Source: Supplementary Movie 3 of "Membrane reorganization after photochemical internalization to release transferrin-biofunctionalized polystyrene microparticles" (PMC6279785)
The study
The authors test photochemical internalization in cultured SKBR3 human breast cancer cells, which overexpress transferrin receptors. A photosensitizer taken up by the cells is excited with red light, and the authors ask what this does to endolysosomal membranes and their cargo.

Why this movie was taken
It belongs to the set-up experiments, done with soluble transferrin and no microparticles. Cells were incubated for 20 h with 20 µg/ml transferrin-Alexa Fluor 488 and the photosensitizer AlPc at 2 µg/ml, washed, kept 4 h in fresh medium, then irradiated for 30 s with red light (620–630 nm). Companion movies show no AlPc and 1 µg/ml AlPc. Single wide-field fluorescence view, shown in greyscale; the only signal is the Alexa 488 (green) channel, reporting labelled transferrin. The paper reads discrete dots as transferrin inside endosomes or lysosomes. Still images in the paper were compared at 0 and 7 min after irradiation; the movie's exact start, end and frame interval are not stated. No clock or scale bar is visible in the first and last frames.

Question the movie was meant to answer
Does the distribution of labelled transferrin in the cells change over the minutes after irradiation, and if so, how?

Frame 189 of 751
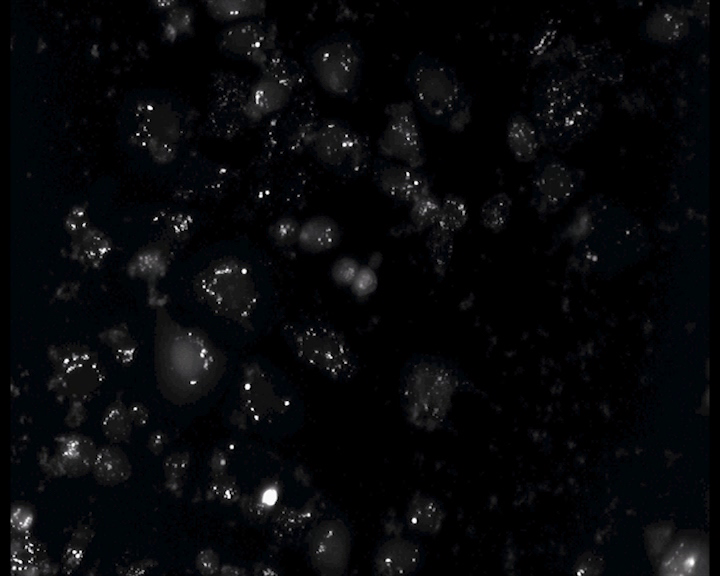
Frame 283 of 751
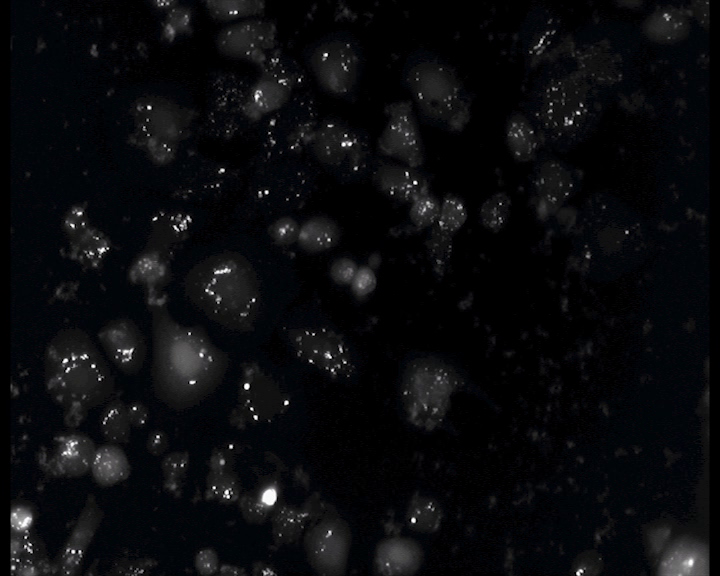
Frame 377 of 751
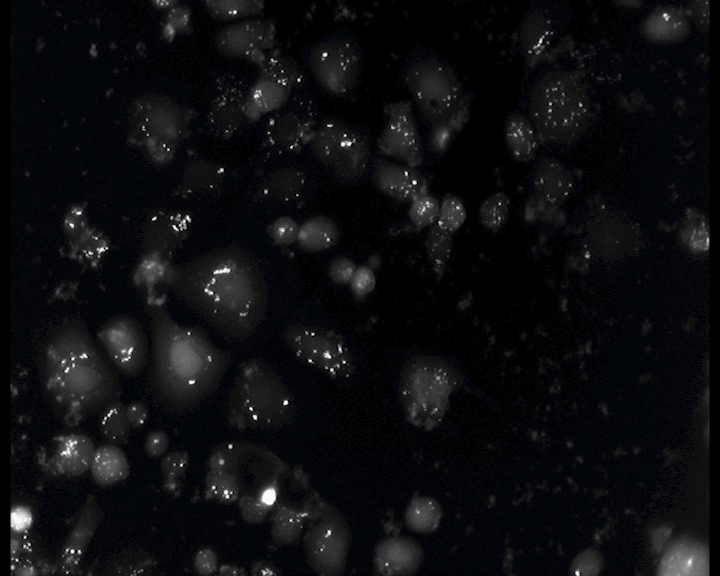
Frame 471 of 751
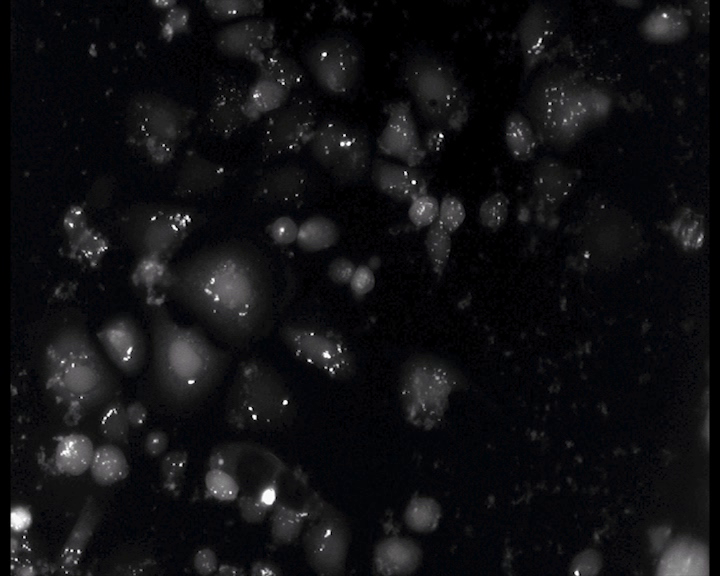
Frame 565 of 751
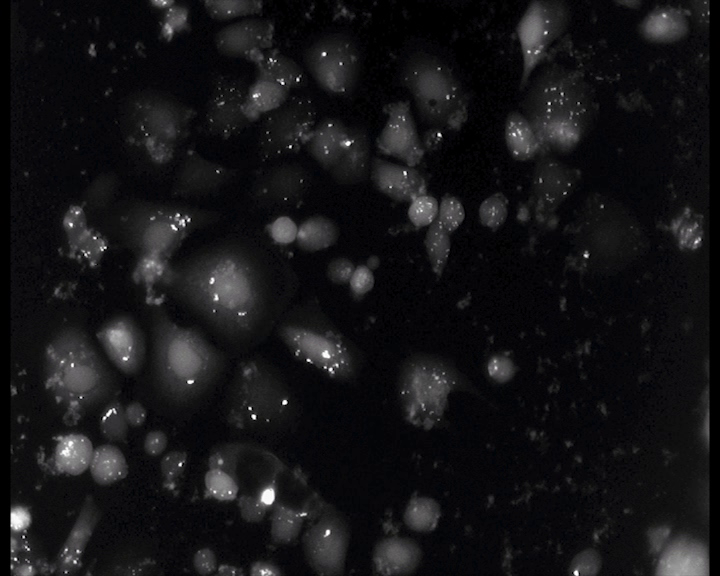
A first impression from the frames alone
Released label collects in a sharply bounded central disc, probably the nucleus. Seen: a defined disc inside the ring of dots becomes brighter than the surrounding cell body in several cells; in the arc-bearing cell it keeps rising between about frames 189 and 283, after the periphery has nearly stopped. Known: intact transferrin (about 80 kDa) should cross nuclear pores poorly. Inference: the dye may be on lysosomal fragments small enough to enter and bind, or nuclear pores may be damaged. Cell thickness in wide field contributes, but does not readily explain a sharp edge and a delayed rise. If so, the haze does not measure delivery of intact transferrin.

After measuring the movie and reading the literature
Released dye fills a central disc without lag
When single vesicles burst after light treatment, the released green label fills a nucleus-sized central disc and the outer cell together, within the time resolution of the movie, which fits small dye fragments entering the nucleus or simply a thicker cell centre, and no stain was used that could tell which.

No nuclear dye, optical sections, volume marker or gel exists for this movie, so what the disc is, and how big the label in it is, stay untested.

Light-treated SKBR3 cells lose fluorescent dots and fill with green haze. The first reader saw it collect in a sharply bounded central disc, probably the nucleus, and go on rising there after the cell edge had stopped.

The disc is real: 5 of 7 cells examined have one, one is doubtful, one is nearly flat. It is about 13 um wide (inferred scale) and up to 4 times brighter than the cell body. With half the photosensitiser, 2 of 4 profiled cells show it; without it there is no haze. The sharpness is overstated: early contours are partly coarse grey steps, and the later edge is a broad knee on a dome.

The claimed delay is not there. Between frames 189 and 283 the disc outgrew the cytoplasm in only 1 of 4 cells, by 4%. A better test comes from single vesicles bursting, which lift the whole cell abruptly. In nine such steps in five cells the disc was ahead in four, equal in one and behind in four, mostly by very little; timing peaked at zero lag in all five cells. The same fit recovered artificial lags of 4, 12 and 40 frames.

One result cuts the other way. From frame 283 to 741 the disc/cytoplasm ratio rose in 4 of 4 cells, by 9 to 30%, and a slow term was positive in 3 of 4 fits. Slow accumulation, display response or cell rounding could each do that.

If the disc is nuclear, label crosses the envelope within about 2 s (assuming the movie lasts 7 min). Ten-kilodalton dextran takes about 22 s in permeabilised HeLa cells, so the label would be smaller still, as digested transferrin could be. If instead the cell is just thicker at its centre, zero lag follows trivially. A dye-excluding nucleus should look dim, and 0 of 10 later step images show a dark hole; one of five early ones shows a brighter rim, on a display step. Damaged pores are also possible. I lean slightly to small fragments, at 0.42 against 0.33 for thickness.

Fig. 1a shows this field and its bright centres, undiscussed; the text calls the haze cytosolic. Abrupt photo-release, nuclear spread and escape of partly degraded cargo are known. What remains new is the co-timing in this assay: a caution about reading diffuse dye as intact cargo, not a mechanism.

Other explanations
1. Thickness only: cytosolic dye in a rounded, thicker cell centre in wide field. For: predicts zero lag and equal steps; dome profiles and broad edges; 1 of 7 cells nearly flat; most movie 2 cells near uniform. Against: knee at disc edge, ratios of 2.5-4, and a dye-excluding nucleus should lower the centre. 0.33.
2. Slow nuclear accumulation or binding (closest to the first reader). For: ratio above 1; ratio rises after 283 in 4 of 4 cells, slow fit term positive in 3 of 4. Against: disc faster in only 1 of 4 cells in the claimed window; fast component dominates; slow term negative in ring; drift can come from display response or rounding; in movie 2 it falls in 1 of 2. 0.12 as main cause.
3. Nuclear-pore damage admitting intact transferrin. For: photosensitiser present. Against: would need very leaky pores from the first ruptures. Untested. 0.08.
4. Display artefact (clipping, plateaus, sharpening, background rise 0 to 12-19). Explains crisp early contours and perhaps ratio drift; not the late discs absent in the control. 0.05.

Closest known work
Nearest: PMC4685267 (opened, passages): single endosomes release cargo abruptly in seconds, seconds to minutes after light. Same stepwise photo-release; differs in cargo (peptide-carried RNA) and has no disc/cytoplasm timing in the passages read.
PMC3056768 (opened, passages): TMR-TAT spreads through the cell within seconds of photo-release and collects at nucleoli; small peptide.
PMC3816665 (opened, review passages): cites light-driven redistribution of labelled cargo to cytoplasm and nucleus, and escape of TAT-proteins after partial degradation: the general idea.
PMC11020410 (opened): size-dependent nuclear entry rates; permeabilised HeLa.
PMC12867411 (opened, passages): Alexa 488 and 3/10 kDa dextran enter nuclei quickly in permeabilised cells including breast lines.
PMC4052257 (opened, passages): Alexa-saporin endolysosomal release read as cytosolic.
PMC6279785 (source, opened): discs visible, called cytosolic transferrin.
PMC7793540, PMC8972055, PMC7156650 (opened, passages): nothing closer.
Left as new: only the measured co-timing of disc and cell body at single ruptures in the transferrin assay.

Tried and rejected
Disc rising after the periphery stops (189-283): not supported in 3 of 4 cells and only 4% in the fourth. Lag beyond a few frames: rejected by step fractions, derivative correlation and lag fits with simulated positive controls. A strictly constant ratio: also rejected, since it rises after frame 283 in 4 of 4 cells. Drift (5 px) corrected, no repeated frames. Early contours as a nuclear boundary: rejected, display plateaus. Scatter curvature below about 20 grey levels: not used, same reason. Nine searches found no report of transferrin fragments entering the nucleus after photochemical release (34 include these).

